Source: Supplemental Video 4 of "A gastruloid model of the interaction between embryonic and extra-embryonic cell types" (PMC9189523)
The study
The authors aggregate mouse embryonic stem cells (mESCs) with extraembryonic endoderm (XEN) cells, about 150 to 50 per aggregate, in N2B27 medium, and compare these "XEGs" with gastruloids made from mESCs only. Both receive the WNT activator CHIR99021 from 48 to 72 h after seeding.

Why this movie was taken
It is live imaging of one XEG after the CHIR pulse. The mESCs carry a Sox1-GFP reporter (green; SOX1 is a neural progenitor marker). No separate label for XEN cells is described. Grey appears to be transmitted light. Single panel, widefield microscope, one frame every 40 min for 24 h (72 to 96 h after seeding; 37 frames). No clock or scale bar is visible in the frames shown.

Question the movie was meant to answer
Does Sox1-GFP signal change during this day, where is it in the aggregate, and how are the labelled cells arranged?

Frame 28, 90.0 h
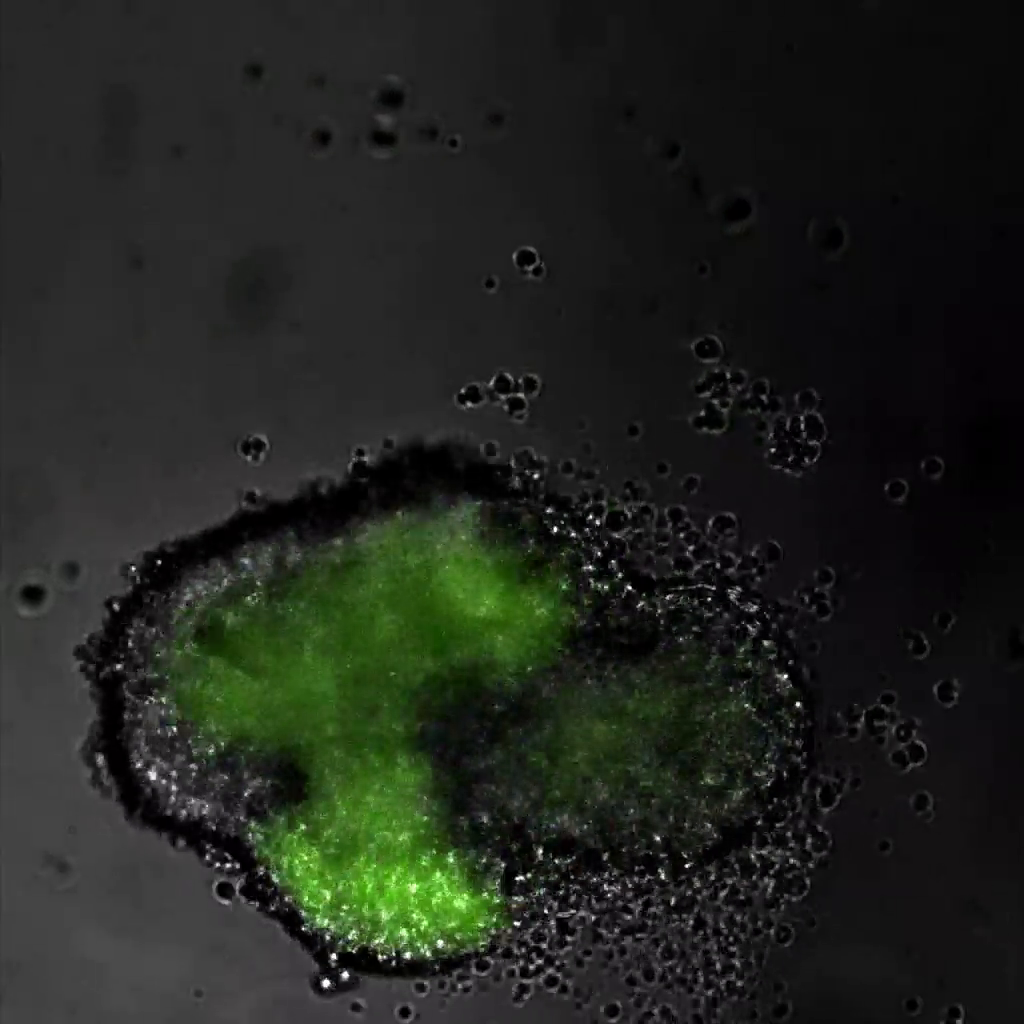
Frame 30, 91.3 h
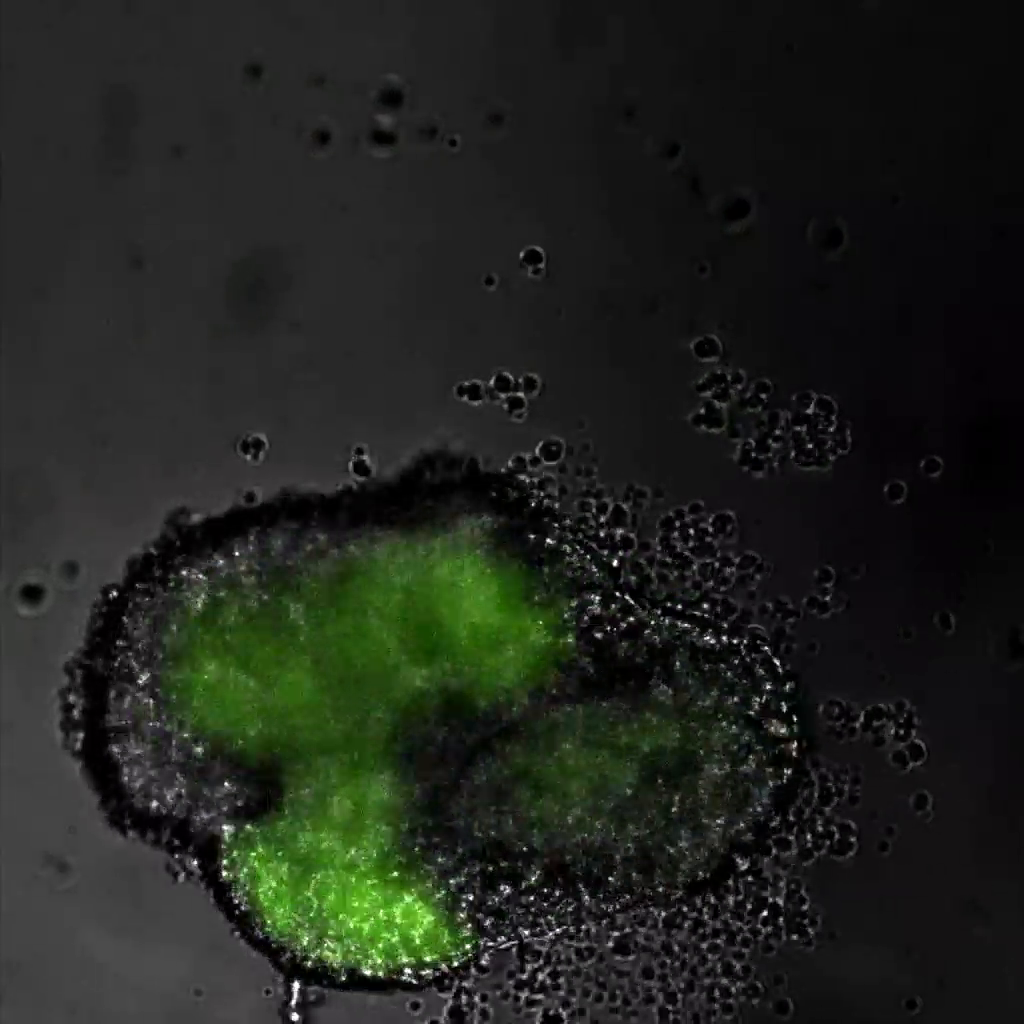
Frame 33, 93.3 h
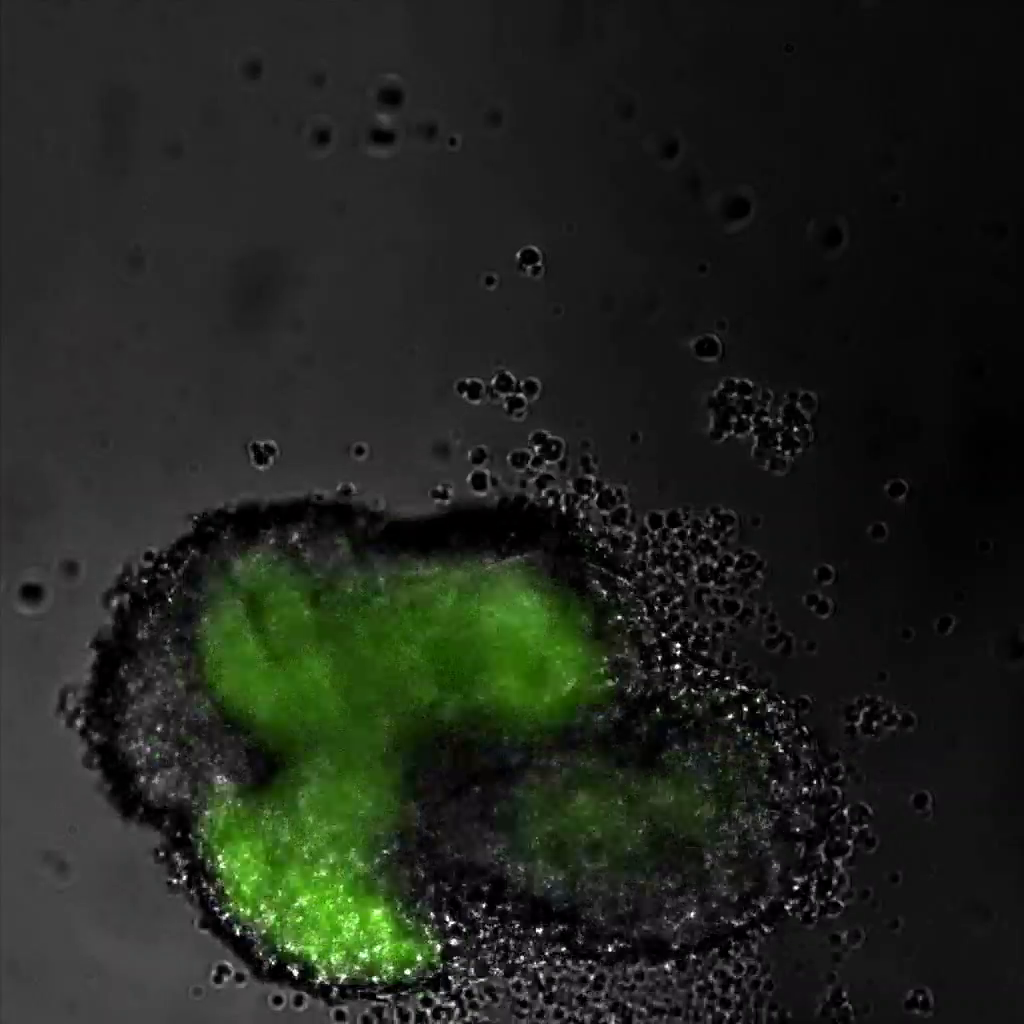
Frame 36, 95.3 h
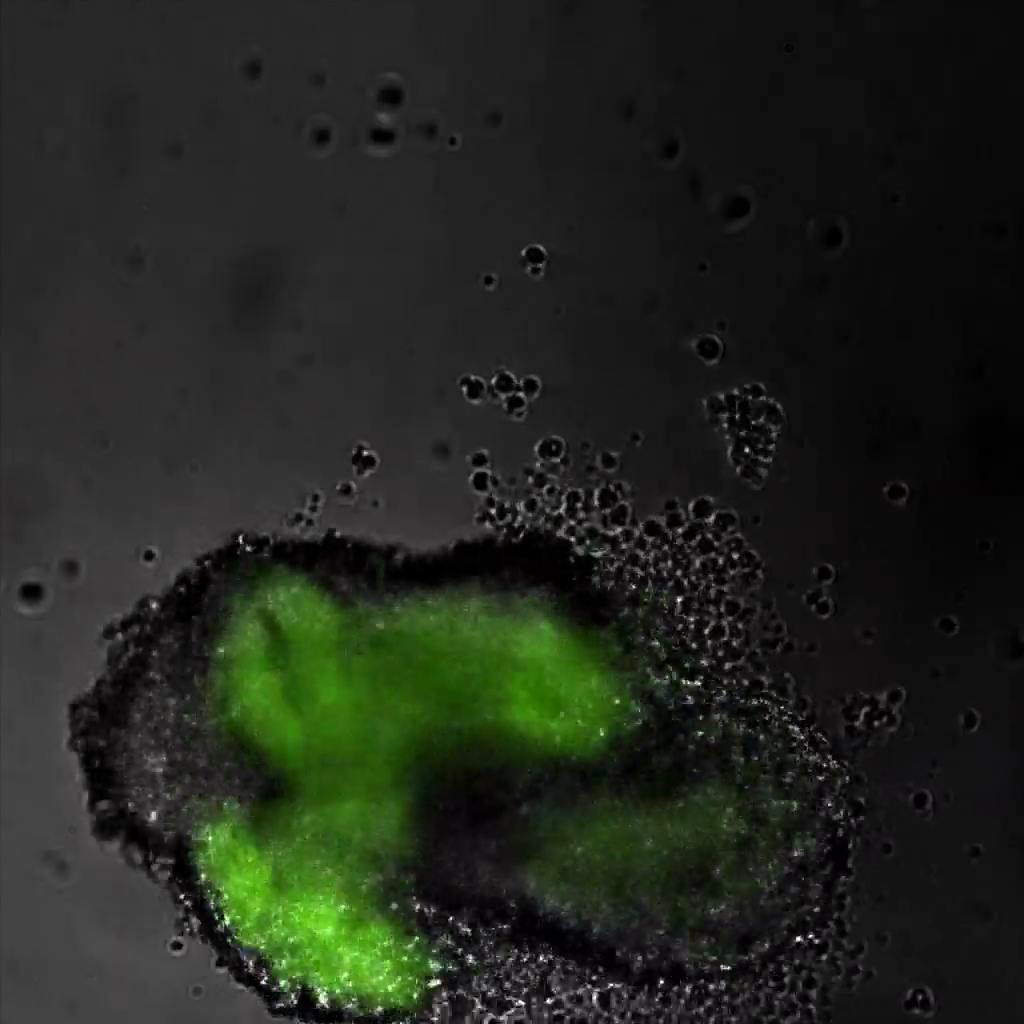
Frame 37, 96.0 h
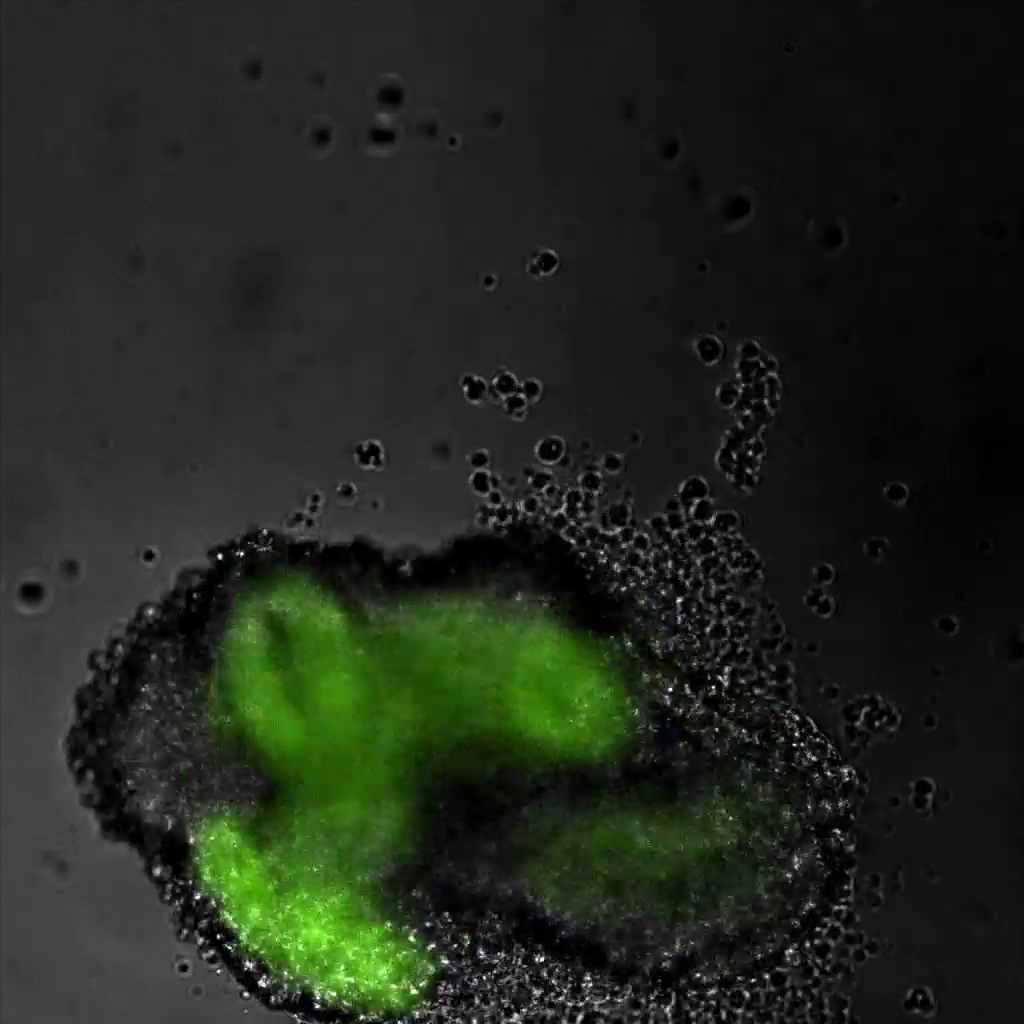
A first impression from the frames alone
A persistent slit flanked by Sox1-positive tissue, like a neural-epithelium lumen. Seen: a narrow dark line lies inside this arch end from 92.0 h. It persists through seven frames, moves with the tissue, and by 95.3-96.0 h has a GFP-positive band on each side and a smooth GFP-positive cap at its outer tip. Known: neural progenitors elsewhere form polarised epithelia around lumens. Inferred: the neural-like cells may be epithelialising within a day of CHIR removal. A fold or a line of Sox1-negative cells would look the same in widefield.

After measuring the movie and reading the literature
Sox1-positive tissue shows a slit, perhaps a lumen
Late in this movie a narrow dark slit sits inside the neural-marker-positive tissue of one mixed stem-cell aggregate; the slit is real, but whether it is a cavity is untested here, and the likeliest reading is one of the lumen-bearing neural epithelia that the source paper already describes and stains.

Neural progenitors usually line up as a columnar sheet with their apical faces towards a cavity. The first reader saw a dark slit inside one end of the Sox1-GFP arch in an aggregate of embryonic stem cells and extraembryonic endoderm cells, and suggested a neural-epithelium lumen. The tests that would show a lumen (apical markers, nuclei, depth) cannot be run on this movie, so that part stays inference.

The slit itself is there, in this one aggregate. It runs obliquely through the arch end and lasts to the end of the movie. Green intensity in it is about 30% below its flanks from 92.7 h onward. Most of that is darkness in transmitted light; a GFP-only trough grows from 5% at 92.0 h to about 22% at 95-96 h. An automatic search picks this slit as the strongest dark line in 3 of 4 late frames sampled, but not at 92.0 h. A dark wedge at the same place is visible in transmitted light from 90 h, with almost no GFP trough, and the fitted tilt changes by about 25 degrees between 92.0 and 92.7 h, so continuity is uncertain. Grey texture smooths over the same hours; the line may have come into focus rather than formed.

Other movies help only a little. A fainter curved line lies in the Sox1-positive mass of Video 5, one of two other mixed aggregates, but the search missed it and its contrast is low. Two of three gastruloids lack a comparable slit by eye; the third, Video 8, has an irregular dark gap with equal or greater contrast. Contrast alone therefore does not identify an epithelium.

The paper's staining is direct for the tissue type, not for this slit. It reports that mixed aggregates, unlike gastruloids, contain columnar SOX2-positive epithelia around lumina, with N-cadherin, ZO-1 and aPKC and a laminin border. Its live panel puts arrows on dark lines in another such aggregate and calls them epithelial structures. It places lumen opening at 48-72 h, before this movie starts.

I judge the slit most likely (about 60%) an edge-on lumen or apposed apical midline of the reported epithelium; a surface crease is the main rival (about 22%). The proposal that cells epithelialise only after CHIR removal is not supported here. What remains new is only that this slit in Video 4 is not individually annotated. Low interest: a real structure of a kind already in the source paper.

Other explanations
1. Surface crease or fold between lobes, at another depth (about 22%). For: the line is dominated by transmitted light, a dark wedge near the arch edge precedes it at 90-91 h with almost no GFP trough, and the aggregate outline is indented nearby. Against: by 94-96 h a GFP-positive cap closes the outer tip and the GFP-only trough deepens to about 0.22, although out-of-focus GFP could hide an open tip.
2. Line of Sox1-negative cells or a tissue boundary (about 10%). For: GFP is reduced but not absent in the line. Against: it is a dark line, not granular grey like the neighbouring Sox1-negative wedge (by eye).
3. Gap in poorly organised tissue, not an epithelium (about 7%). For: cells are shed around the aggregate, and gastruloid Video 8 shows gaps of similar or greater strength. Against: the Video 8 gap is broader and irregular and becomes a diffuse dim centre whose transmitted-light dip falls to 0.04 at 96 h, against 0.46 here.
4. Display or compression artefact (about 1%). Against: it persists, moves, and is found by automatic search in 3 of 4 late frames sampled.

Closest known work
PMC9189523 (opened): the source paper and nearest known result; same system, stage and reporter, and it reports lumen-bearing neural epithelia with polarity staining. What is left as new: only that this particular slit in Video 4 is not individually annotated.
PMC9534772 (opened, passages): ETiX embryoids from ES, TS and iXEN cells form SOX1-positive neuroepithelium and a neural tube by days 7-8; same tissue, different, later and fuller model.
PMC3554725 (abstract only): human ES cells in Matrigel form neuroepithelial cysts with one lumen; different species and matrix.
PMC11469962 and PMC12717004 (abstracts only): human gastruloids or trunk-like structures with a neural tube; different species and induction.

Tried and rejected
Slit as a display artefact: rejected. 92.0 h as a clean onset: rejected (wedge at 90 h; frame 31 not the search maximum). Continuity of the 90 h wedge with the later slit: not established, because the fitted tilt jumps between frames 31 and 32. Dark-line contrast as an XEG-specific test: failed, since gastruloid Video 8 reaches 0.41 and Video 6 0.21. The search also failed its sensitivity check on Video 5: it did not pick the curved line visible there. A local search there gave GFP-only -0.02 at frame 25 and 0.06-0.11 at frames 29-37, grey 0.24-0.36, with best-fit angle and place varying between frames, so those numbers may not all follow one line. Local positive control on the main slit at frame 37 worked (green 0.35, GFP-only 0.23, grey 0.46). Video 4 as a mislabelled gastruloid (GFP is bright at 72 h, unlike Video 3): not excluded by a XEN label, but Video 5 is also bright at 72 h and Video 6 matches the Fig. 1e gastruloid, so the text's numbering was kept. A check failed (missing module) and a check gave no output; a check replaced them at half resolution.

